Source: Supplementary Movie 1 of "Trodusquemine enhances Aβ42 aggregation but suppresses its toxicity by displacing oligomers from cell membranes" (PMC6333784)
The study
The authors test how trodusquemine, an aminosterol first isolated from dogfish shark liver, affects aggregation and toxicity of the amyloid-β peptide Aβ42, in vitro, in neuroblastoma cells and in a C. elegans model of Alzheimer's disease ("AD worms").

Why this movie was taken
It illustrates the automated behaviour assay, as the no-drug condition; companion movies show AD worms given 20 µM trodusquemine and wild-type worms with or without it. The animals are strain GMC101, expressing human Aβ42 in body wall muscle, kept without drug from the L4 larval stage at 24 °C, on plates with FUdR to block offspring, and filmed at day 5 of adulthood. Worms were washed off in M9 buffer and spread in liquid over a food-free 9 cm agar plate. Single wide-field greyscale view; worms are dark on a light background, with no fluorescent marker shown. The assay records 60 s at 20 frames per second; the file has 200 frames, so whether it is an excerpt or resampled is unsure. No clock or scale bar.

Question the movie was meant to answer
How do untreated AD worms move in liquid at day 5, in body bending and travel, and how much do individuals differ?

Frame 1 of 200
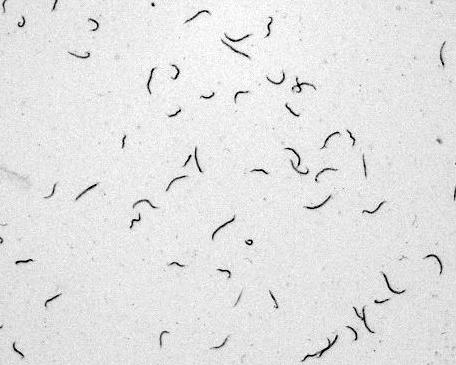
These are adult *C. elegans* whose body wall muscles make human Aβ42. In a healthy worm, four longitudinal strips of muscle bend the body: cholinergic motor neurons excite one side, while GABAergic neurons relax the opposite side. In liquid this alternation produces swimming, with C-shaped bends that in healthy young wild-type adults can reverse direction more than four times a second, or about two full cycles (PMC2729753). In GMC101, earlier work links Aβ42 aggregation in muscle to severe paralysis within 48 h of a shift from 20 to 25 °C (PMC3519830), so bend rate and travel serve as a readout of muscle function. This untreated group sets the baseline against which trodusquemine can be judged.

At this instant the population holds many postures. Numerous worms are curved into a C or shallow arc, as expected mid-stroke, while others are nearly straight or carry more than one bend, and one is curled into a closed ring. The bent bodies show that curvature is present, but not whether muscle is actively cycling: a straight worm may be passing between strokes or be paralysed, and a C may be a fixed posture. Apparent body length also varies, perhaps through differences in growth or bending out of the plane. A few worms touch or cross, probably by chance. Aβ42 itself is not visible, so impairment must be judged from the coming movement.

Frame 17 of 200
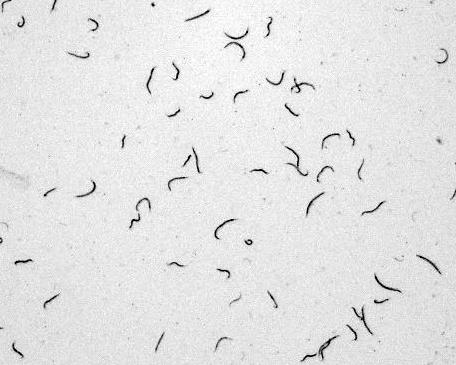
The population splits into worms whose muscle is cycling and worms holding a fixed shape. One of the two neighbours near the top swings from one C through straight to the opposite C and back, a full alternation in about 16 frames (0.8 s if these are native 20 fps frames). A worm in the lower right cluster does much the same, so in these animals motor neurons still drive both sides in turn, and muscle still shortens and relaxes despite Aβ42 expression.

Others only deepen one bend slowly, such as the long worm at the centre. Many keep their posture almost exactly, including the closed ring, several hooks and kinked short worms, so those curves are not strokes in progress. Even active swimmers travel little.

Uneven Aβ42 damage between individuals could explain this spread, but under a second of stillness may also be a pause, so paralysis is not yet shown.

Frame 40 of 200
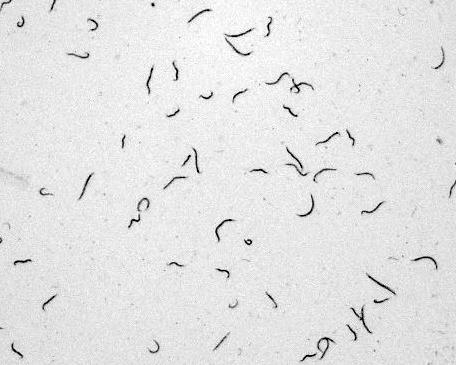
The swimmers keep a regular rhythm, so the circuit that alternates the two muscle sides still works in them despite Aβ42. The worm right of centre goes from one C to the opposite C and back in about 17 frames (roughly 1.2 cycles per second if native 20 fps), and a worm at the left takes nearer 19. Even so, neither travels far.

A slower class is clearer now: several worms open an arc once into an S or a shallower bend and hold it, as if muscle contracts but rarely completes a stroke. An arched worm left of centre does the reverse, tightening slowly until by about frame 36 it is an almost closed ring. One worm at the lower right repeatedly deepens and relaxes a bend on the same side, never reversing it. Weaker muscle on the other side could explain this, but so could a steering bias.

A thin worm curls into a ring, reopens and reorients, so a ring need not be paralysis. A small worm at the left, straight at first, abruptly hooks, so its stillness was a pause. The small closed ring, and many hooks and kinks, have now held through both intervals, making lasting immobility likelier there.

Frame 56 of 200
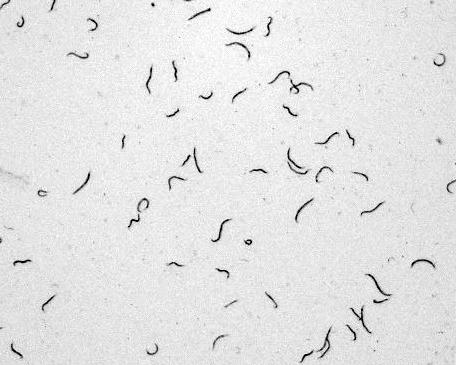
Several worms complete a full alternation over broadly similar times, so their motor circuits still cycle while other animals barely bend. The smaller worm right of centre and a faint one at the bottom take about 16 frames, roughly 1.25 cycles per second if native 20 fps. The worm at the far lower right unbends, curves the other way and regains its original arch by 56; because it had held that arch beforehand, its cycle is nearer 20 frames.

Below that smaller worm, a larger one falters within a stroke: it straightens in about five frames, stays nearly straight for about eight, then bends shallowly the other way. Weak contraction on the new side, or a brief pause in motor drive, could explain this. The central worm changes its C to an S and largely holds it, while one near the right edge curls almost into a ring and one left of centre stays in the near-ring it has already formed.

A loop in the lower right cluster opens, again showing that coiling can be reversible. The small closed ring and many kinked worms remain fixed for a third interval, strengthening the case for severe impairment. Age could contribute alongside Aβ42.

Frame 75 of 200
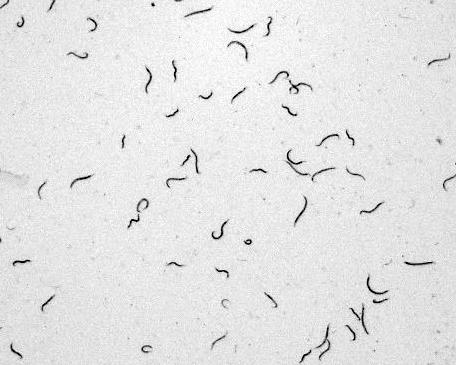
The motor circuit can stall and then restart, so some weak strokes here reflect interrupted drive rather than muscle that cannot contract. The larger worm right of centre, which faltered earlier, now makes a full C at about frame 59 and a full opposite C by about 68. That argues against lasting weakness on one side. Conversely, the steady swimmer at the far lower right reverses, then straightens by frame 72 and is still nearly straight at 75, losing its rhythm.

Coiling is likewise a passing state in some animals: the near-ring by the right edge holds to about frame 67, then uncoils over about eight frames, while a worm at the bottom that was alternating curls into a ring. A worm left of centre keeps its near-ring unchanged through the whole interval. Such long same-side contractions might reflect delayed switching between muscle sides.

In the top pair, one worm completes a cycle in about 18 frames while its neighbour tightens its arch to about 67 and then only begins to relax it. The central worm slowly hooks one end. The small closed ring and many kinked worms remain unchanged, so individual differences persist.

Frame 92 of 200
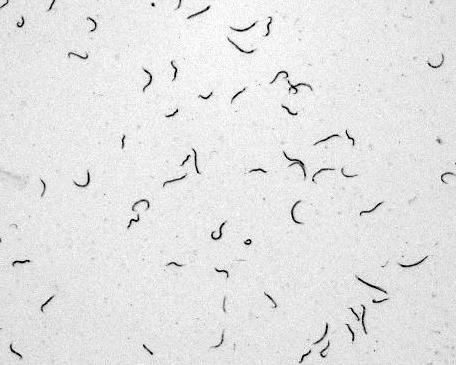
The far lower right swimmer restarts after its stall, showing that its muscle remained contractile and that the pause probably lay in motor drive. It stays nearly straight until about frame 81. A bend then appears at one end and involves most of the body by 86, and by 92 the worm curves the opposite way. Bending that spreads along the body fits sequential muscle activation.

Other animals cycle incompletely. The larger worm right of centre reverses once, then forms the same C twice, only relaxing to a shallow bend between, although it has alternated fully before. A worm in the lower right cluster takes the whole interval to unbend through an S, arch weakly and straighten. Uneven drive or Aβ42-weakened muscle could explain both.

A smaller worm right of centre keeps a cycle of about 14 frames. In the top pair, the worm that only tightened its arch now reverses, and the ring at the bottom uncoils within six frames. The near-ring left of centre, held for some 50 frames, starts to open into a C by 92, so even a long-held coil need not be paralysis. Meanwhile the small closed ring and many kinked worms stay fixed, keeping the population sharply divided.

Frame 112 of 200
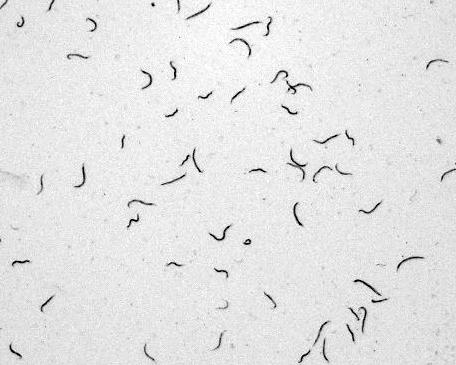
Complete strokes return in some worms that cycled imperfectly before, so part of the variation lies within each animal's motor drive rather than in fixed muscle damage. The larger worm right of centre now swings from one full C to the opposite C and back in about 20 frames. In the lower right cluster, the worm that had arched weakly pulls into a deep C by frame 99, then takes until 112 to reverse faintly; that muscle can still shorten strongly on one side.

Good swimmers lapse too. The far lower right worm arches, straightens by 109, then arches the same way again, as if the switch to the other side failed. The smaller worm right of centre slows from about 14 frames to more than 20, lingering nearly straight. A model in which sensed bending triggers the switch reproduces *C. elegans* undulation (PMC8560089), so weakened bending might disturb it, but this is a guess.

Near the upper right edge, a worm holds its C for about ten frames before reversing. The central hook opens late, and the coiled worm left of centre unrolls to a shallow S. One worm of the lower right cluster, fixed until now, slowly hooks one end. The closed ring and many kinked worms remain unchanged.

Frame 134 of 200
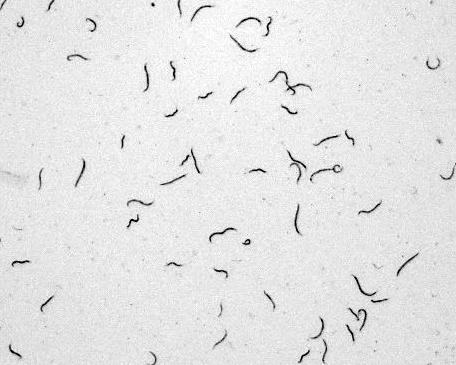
Switching between muscle sides succeeds again in some animals, while others reinforce a bend they have already made. The far lower right worm, whose reversal failed earlier, deepens its arch to frame 119, passes through an S at 123 and is in the opposite C by 127. That recovery favours a transient timing fault over lost contractility. The larger worm right of centre bends one way, straightens at 123, then bends the same way more fully before reversing by 134.

Some bends outlast a normal stroke. The worm near the upper right edge reverses by 123, then holds and deepens its new C to 134. The smaller worm right of centre regains a cycle of about 14 frames, then overshoots into a ring. Delayed inhibition of the contracted side could do this, but that is a guess.

The lower right cluster worm again pulls strongly on the side opposite its faint arch at 112, hinting at a bias. A worm at the left stalls nearly straight from 116. The small closed ring and many kinked worms remain fixed.

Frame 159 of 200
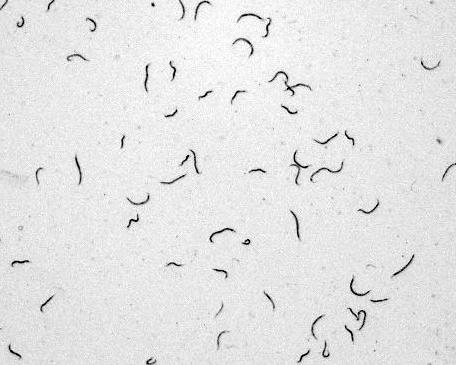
Fast rhythm and slow, drawn-out bending coexist in this population, so Aβ42 worms are not simply mobile or paralysed. The worm at the right edge, one of the top pair and the larger worm at the left each complete a full alternation in about 17 frames, whereas an S-shaped worm left of centre takes the whole interval to close one smooth C. That muscle can shorten, but drive to it or contraction itself is slow.

The lower right cluster worm arches weakly at 142, then pulls deeply back to its favoured side by 155 and holds it. This repeat strengthens the case for a bias, from uneven muscle damage or a steering preference. The larger worm right of centre again bends twice on one side before reversing, while the far lower right worm reverses by 147 and then lingers in a shallow bend.

The ring seen at 134 uncoils and resumes bending, still touching the worm beside it; a worm at the bottom coils, opens and coils again by 159. A nearly straight worm at upper centre slowly bends at one end, so some seemingly fixed animals can still contract. The small closed ring and many kinked worms remain fixed.

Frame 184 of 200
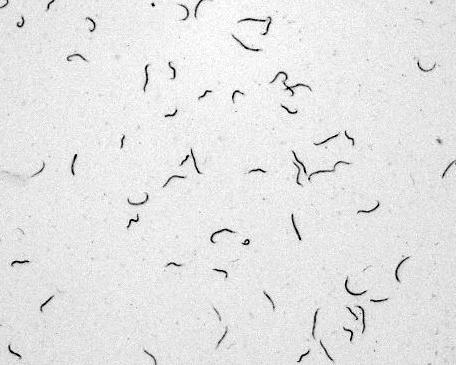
Alternation of the two muscle sides resumes in some worms but stays lopsided in others. The far lower right worm, which had lingered in a shallow bend, forms a C by 167, the opposite C by 177 and the first again by 185, a cycle of about 18 frames. Its earlier lapses therefore look like interruptions of drive. The lower right cluster worm again arches only weakly on one side at 171, then pulls deeply to its favoured side by 184, a slow stroke of about 28 frames. The upper right worm is similar, reaching only a shallow reverse arch at 173 before returning to a deep C. These repeats fit unequal drive or contraction between sides.

Right of centre, the smaller swimmer still touches a longer worm end to end, so the two can look like one animal flexing one end. The swimmer lingers nearly straight to about 172, then hooks and arches again, while the longer worm only flattens its arch slowly.

The ring at the bottom uncoils by 163; a tight hook in the lower right holds to 171, then opens, and a neighbouring hooked worm unbends by about 186. The small closed ring and many kinked worms remain fixed.

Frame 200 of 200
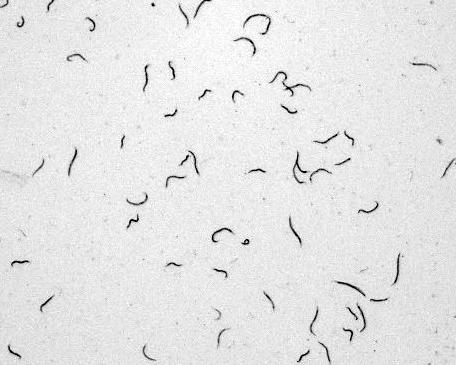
The motor drive of good swimmers still lapses as the movie ends. The far lower right worm relaxes almost straight by 189, then remakes the same C by 195 instead of reversing. Unequal strokes also recur: the lower right cluster worm takes the whole interval to go from a deep C through an S to a weak arch, and the upper right worm relaxes its C from about 188 before reversing faintly. By contrast, the smaller worm right of centre, now breaking contact with its long neighbour, cycles in about 12 frames and one at the bottom in about 13, roughly 1.5 to 1.7 per second if native 20 fps, so some muscle still works fast.

The worm left of centre simply holds its slow C. The small closed ring and roughly ten kinked worms have kept nearly the same shapes throughout. The untreated population thus spans rhythmic, erratic, slow and immobile animals, nearly all with little net travel. Uneven Aβ42 damage probably contributes, but age or handling may too; only the companion movies can separate these.

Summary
Motor neurons in these worms excite muscle on one side while inhibiting the other, and alternation produces swimming bends. Human Aβ42 is made in that muscle, but its aggregates cannot be seen here. From frames 1 to 17, animals completing full alternations separated from animals holding a posture. Through frame 56, several kept cycles of about 16 to 20 frames, or 1.0 to 1.25 per second if the frames are native 20 fps. From 56 to 134, the far lower right worm and others stalled, repeated a same-side bend and then reversed again, so their muscle remained contractile. A slow class ran alongside: one worm left of centre closed into a near-ring by 36, held it for some 50 frames, unrolled to an S by 112 and closed an opposite C by 159. At 200, fast cycles of 12 to 13 frames coexisted with roughly ten nearly unchanged worms, including the small ring, whose free end shifts only slightly. Other apparently fixed animals change slowly, such as a short curved worm at upper centre that becomes S-shaped.

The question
Largely answered. Of 39 untreated AD worms that could be followed singly for at least 60 frames, 8 bent rhythmically (five or more cycles per 200 frames), 13 hardly changed their overall bend, and 18 lay between. Rhythmic worms travelled about one body length in the movie, still ones under 0.2. In the untreated wild-type companion movie, 27 of 28 followed worms were rhythmic, yet their typical cycle (about 24 frames) and travel (about 0.7 body length) were no better than those of rhythmic AD worms. The main deficit is therefore how many animals cycle, not the rate of those that do. In the treated AD movie 24 of 45 were rhythmic, consistent with a drug benefit. Each condition is one plate, crossing worms were left out, and the uncertain time base limits absolute rates.

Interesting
1. Capable swimmers lapse and recover (frames 56 to 134, 184 to 200). This could mean disturbed switching, perhaps through altered stretch feedback from weakened muscle. I am confident of the lapses, but the cause is a guess: wild-type worms vary their cycle and sometimes pause too, and too few AD swimmers were followed to show a difference. Longer recordings, with calcium imaging of motor neurons and muscle in swimming worms with and without Aβ42, would test it.

2. The lower right cluster worm bends deeply to one side and weakly to the other in every cycle, about 27 frames each. Uneven muscle damage or a steering bias could explain this. I am confident of the asymmetry but not that it is due to Aβ42, because 3 of 27 wild-type worms were comparably lopsided. Longer tracking, followed by aggregate staining and muscle imaging on each side, would distinguish the causes.

3. Near-immobile worms are short: their typical body length is about 60% of that of rhythmic swimmers, although some small, thin worms cycle fast. Impaired growth or sustained contraction might link shape and mobility. I am fairly confident of the difference, less so of the cause, since coils and kinks make worms measure short. Measuring length before and after muscle relaxation with levamisole-receptor block or anaesthetic, in age-matched worms, would test this.

